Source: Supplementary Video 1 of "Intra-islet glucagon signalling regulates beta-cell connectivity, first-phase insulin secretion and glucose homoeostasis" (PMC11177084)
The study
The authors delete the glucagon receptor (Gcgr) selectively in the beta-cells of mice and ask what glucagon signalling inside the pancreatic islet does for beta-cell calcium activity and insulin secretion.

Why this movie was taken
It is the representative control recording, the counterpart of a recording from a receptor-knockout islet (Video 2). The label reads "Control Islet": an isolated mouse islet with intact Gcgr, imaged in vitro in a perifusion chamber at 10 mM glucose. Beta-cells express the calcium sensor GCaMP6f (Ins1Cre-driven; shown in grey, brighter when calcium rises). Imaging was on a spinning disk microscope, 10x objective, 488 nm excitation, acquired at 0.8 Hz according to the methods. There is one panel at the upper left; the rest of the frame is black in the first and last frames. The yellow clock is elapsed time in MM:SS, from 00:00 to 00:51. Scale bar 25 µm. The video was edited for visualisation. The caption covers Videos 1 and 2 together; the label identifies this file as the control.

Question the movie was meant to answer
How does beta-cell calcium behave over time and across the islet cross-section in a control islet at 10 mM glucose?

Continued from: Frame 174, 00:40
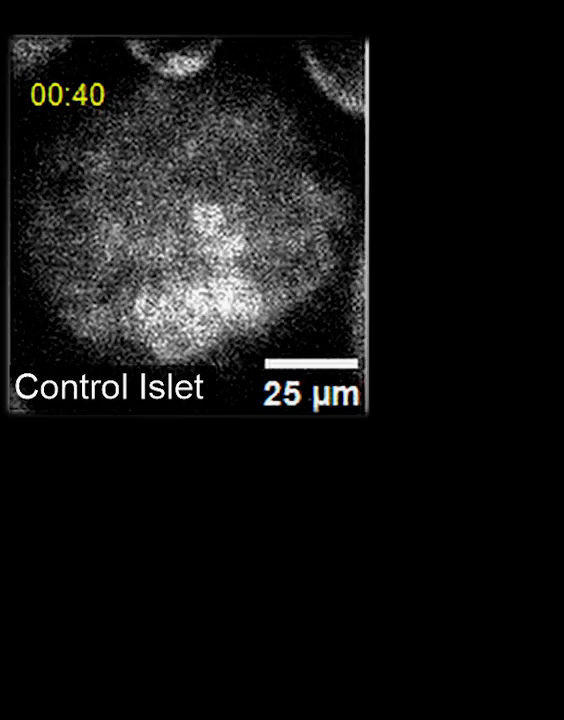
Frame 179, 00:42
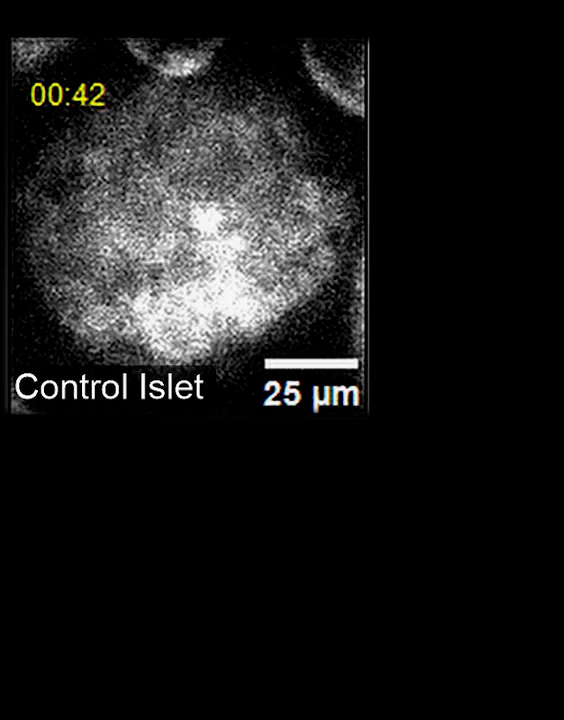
The fourth calcium pulse has gone from a start along the active margin to a response across the whole islet section. By 00:42 GCaMP6f saturates in much of the margin cluster and in the central cell or cells, and the tissue joining them fills in. The flanks are now about 70 to 80% above rest, and beta-cells toward the opposite edge and outer flank about 35 to 45%. Neighbouring islets stay about level, so calcium entry is outpacing removal in this islet.

The far edges trail the margin by about one second over some 45 µm, which suggests spread at tens of micrometres per second. Waves in mouse islet slices average about 80 µm per second [PMC3554663], so recruitment through connexin-36 is a reasonable explanation. Saturation and sampling every 1.2 seconds make the speed approximate.

A dim patch persists between the strip and one flank, but it rises by about 70% over its own rest, as the flank does. It is probably beta-cells that express little sensor or lie out of focus, although scattered light could contribute.

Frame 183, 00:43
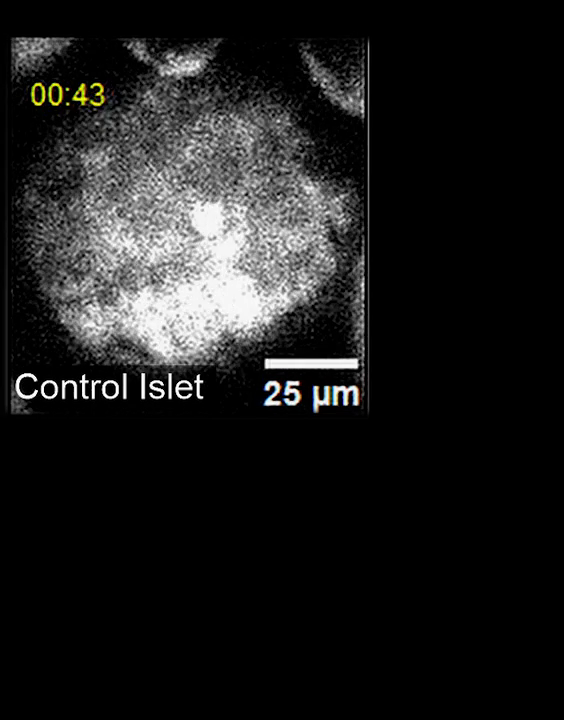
The fourth calcium pulse is still building about three seconds after its onset, so calcium entry continues to exceed removal across the islet. GCaMP6f now saturates across most of the margin cluster and in the central cell or cells. The roughly cell-sized spot beside them saturates too, but it rises in step with the cluster and does not trail it, so its somewhat late peak in the third pulse does not repeat as a fixed property of that cell.

The steepest gains now lie outside the cluster: the flanks reach about twice their resting signal or more, and the opposite edge and outer flank about 55 to 75% above theirs. The pulse is therefore shared across the section, with the edges trailing, as expected if connexin-36 coupling spreads depolarisation outward from the margin. The dim patch between the strip and one flank also doubles, which again favours weakly reporting or out-of-focus beta-cells. The neighbouring bodies gain about a tenth, mostly one of them, perhaps from scattered light or activity of their own, which is far less than this islet's doubling.

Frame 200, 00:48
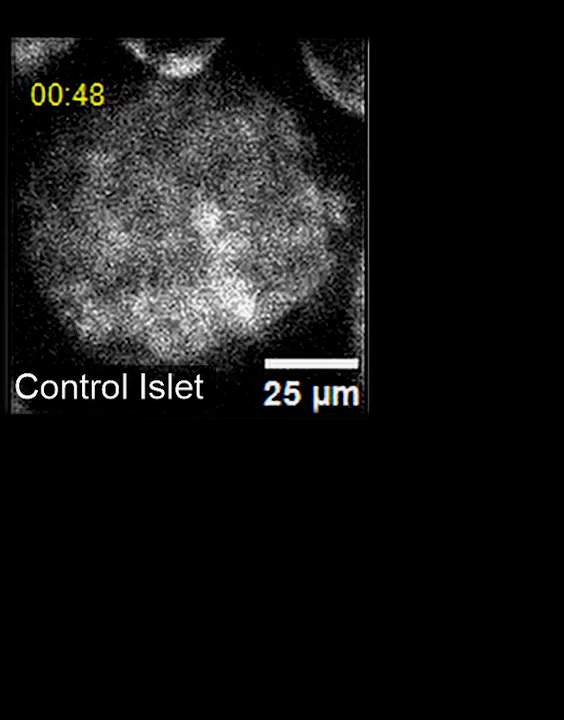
The islet is ending its fourth calcium pulse, first unevenly and then together. At 00:44 both flanks and the opposite edge still gain or hold GCaMP6f while part of the margin cluster begins to dim. By 00:45 the central cell or cells and the spot beside them fall from full saturation together, yet one corner of the cluster stays saturated, shrinking by 00:46. Between 00:46 and 00:48 the cluster, centre, flanks and opposite edge all drop steeply, while neighbouring islets change much less.

Local calcium therefore probably sags as channels inactivate and pumps and SERCA work at each cell's own pace, until potassium current ends firing across the connexin-36-coupled tissue. The early sag of part of the margin, where the pulse also began, resembles the sag of the cluster in the first pulse, although saturation hides much of that comparison. The central cells' persistence does not repeat as clearly.

At half height the pulse lasts about six seconds, similar to the first two and shorter than the third. If the pause of about 7 seconds holds, the next onset falls after the recording ends.

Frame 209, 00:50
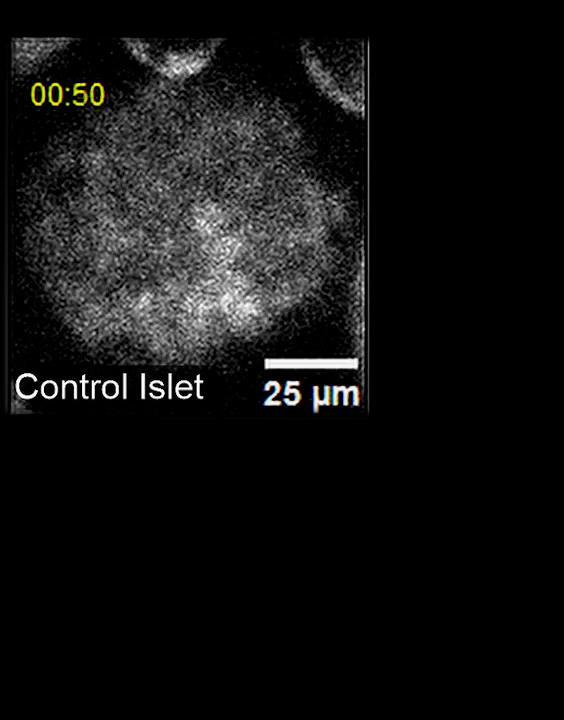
The islet is relaxing from its fourth calcium pulse, and clearance has slowed. After the steep fall to 00:48, GCaMP6f declines gently through 00:49 and 00:50 along the margin, in the tissue between centre and flanks, and in the central cell or cells. The neighbouring islets dim slightly, so part of this small change may be an imaging effect.

This fourth fast-then-slow ending fits firing that stops first, leaving pumps and SERCA to clear a tail. ER leak could sustain that tail, but GCaMP6f reports only cytosolic calcium, so the leak remains a guess. The strip from centre to margin is again the brightest tissue, as in every quiet phase, which supports a standing difference in sensor, focus or resting calcium.

Over about 50 seconds, this control islet has fired four broad but unequal pulses at lengthening intervals. Whether Gcgr signalling shapes that rhythm or its spread needs the knockout comparison.

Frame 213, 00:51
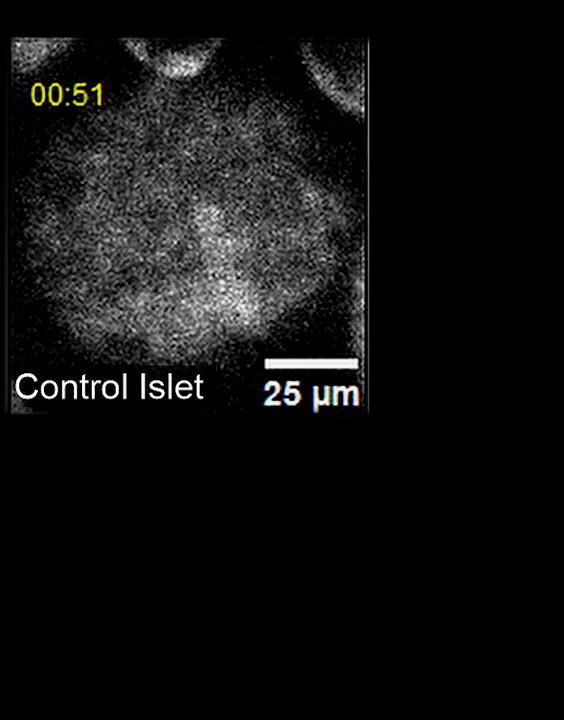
The islet stays in its quiet phase as the recording ends. GCaMP6f slips a little further along the active margin, where small bright patches even out, and across the section. The centre-to-margin strip is still the brightest tissue and the neighbouring islets stay about level. Pumps and SERCA are probably finishing clearance while potassium current keeps the membranes below threshold.

No fifth pulse appears about 11 seconds after the fourth onset. That matches the first interval in length, but it is only a few seconds after firing collapsed, so the pause of 6 to 7 seconds remains untested here. The lengthening of the intervals also rests on only three of them.

In this section, control beta-cells therefore burst together, with every region rising to about one and a half times its rest or more in each pulse. The same margin was caught rising first at 00:01, 00:25 and 00:40, and the second pulse was imaged too late to tell. This supports, without proving, a stable starting region that recruits its neighbours.

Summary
In this control islet, beta-cells work as an electrically coupled tissue. In islets generally, glucose metabolism closes KATP channels, depolarisation opens voltage-gated calcium channels, connexin-36 junctions share the depolarisation, and calcium triggers insulin exocytosis. At 10 mM glucose, GCaMP6f reports four calcium pulses, starting near 00:01, 00:12 to 00:13, 00:25 and 00:40. At half height they last about 5, 6, 8 and 6 seconds. The first sags slowly from its peak at 00:03 and collapses after 00:06; the others collapse by 00:19, from 00:32 and by 00:48. A slow tail follows each collapse, probably as voltage-gated channels close and pumps and SERCA clear calcium. Every region takes part. Beta-cells near one margin and the centre look brightest, partly from a standing difference, but relative to rest both flanks roughly double and the dim opposite edge rises by about 70 to 100%. Quiet phases separate the pulses, including 00:09 and the end at 00:51, probably while potassium current restrains firing. Adjacent bodies, probably neighbouring islets, stay nearly level and never pulse clearly, so the pulses are not illumination changes. Alpha-cells, glucagon, cAMP and insulin are not reported.

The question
Beta-cell calcium in this control islet rises and falls in repeated, islet-wide pulses about 11, 13 and 15 seconds apart. This matches the fast oscillations of mouse islets, 2 to 7 per minute [PMC3554663]. The movie answers the temporal part clearly: compare quiet frames 00:00, 00:09 and 00:51 with active frames 00:03, 00:16, 00:30 and 00:43. The spatial part is answered in outline. At 00:01, 00:25 and 00:40 the same margin rises first relative to its own resting signal, and the opposite edge follows within about a second; the second pulse was imaged too late to tell. Sampling every 1.2 seconds and display saturation limit claims about wave path, single leader cells or amplitudes in the brightest strip. One section of one islet for 51 seconds cannot reveal slow metabolic oscillations. In the companion knockout recording, pulses come about a minute or more apart and the first two fill under a third of the section, but one islet of each kind cannot assign that difference to Gcgr.

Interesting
First, the same margin rises first in the three pulses whose start was caught, so it may be a stable, more excitable initiation site. Confidence is moderate, because normalising to rest argues against a brighter sensor as the cause. Leaders of slow islet waves also sit at the periphery, although in over half of those islets the wave axis shifted between oscillations [PMC11820133]. Faster, unsaturated volumetric imaging, then silencing those cells optogenetically, would test it.

Second, onset intervals lengthen from about 11 to 15 seconds, while the pause at half height changes only from about 6 to 7 seconds. Recovery may therefore start when firing stops, through waning potassium current or ER refilling, though the last onset-to-onset interval also includes the longest burst. Confidence is low with three intervals. Longer recordings with membrane voltage, and SERCA or calcium-activated potassium channel block, would test it.

Third, the opposite edge and outer flank trail the margin by up to about a second over some 45 µm, and in the third pulse they peak last. That fits a wave of tens of micrometres per second, near the 80 µm per second known from islet slices [PMC3554663]. Confidence is moderate for the lag and low for the speed. Imaging at 10 Hz or more, with and without gap-junction block, would test it.

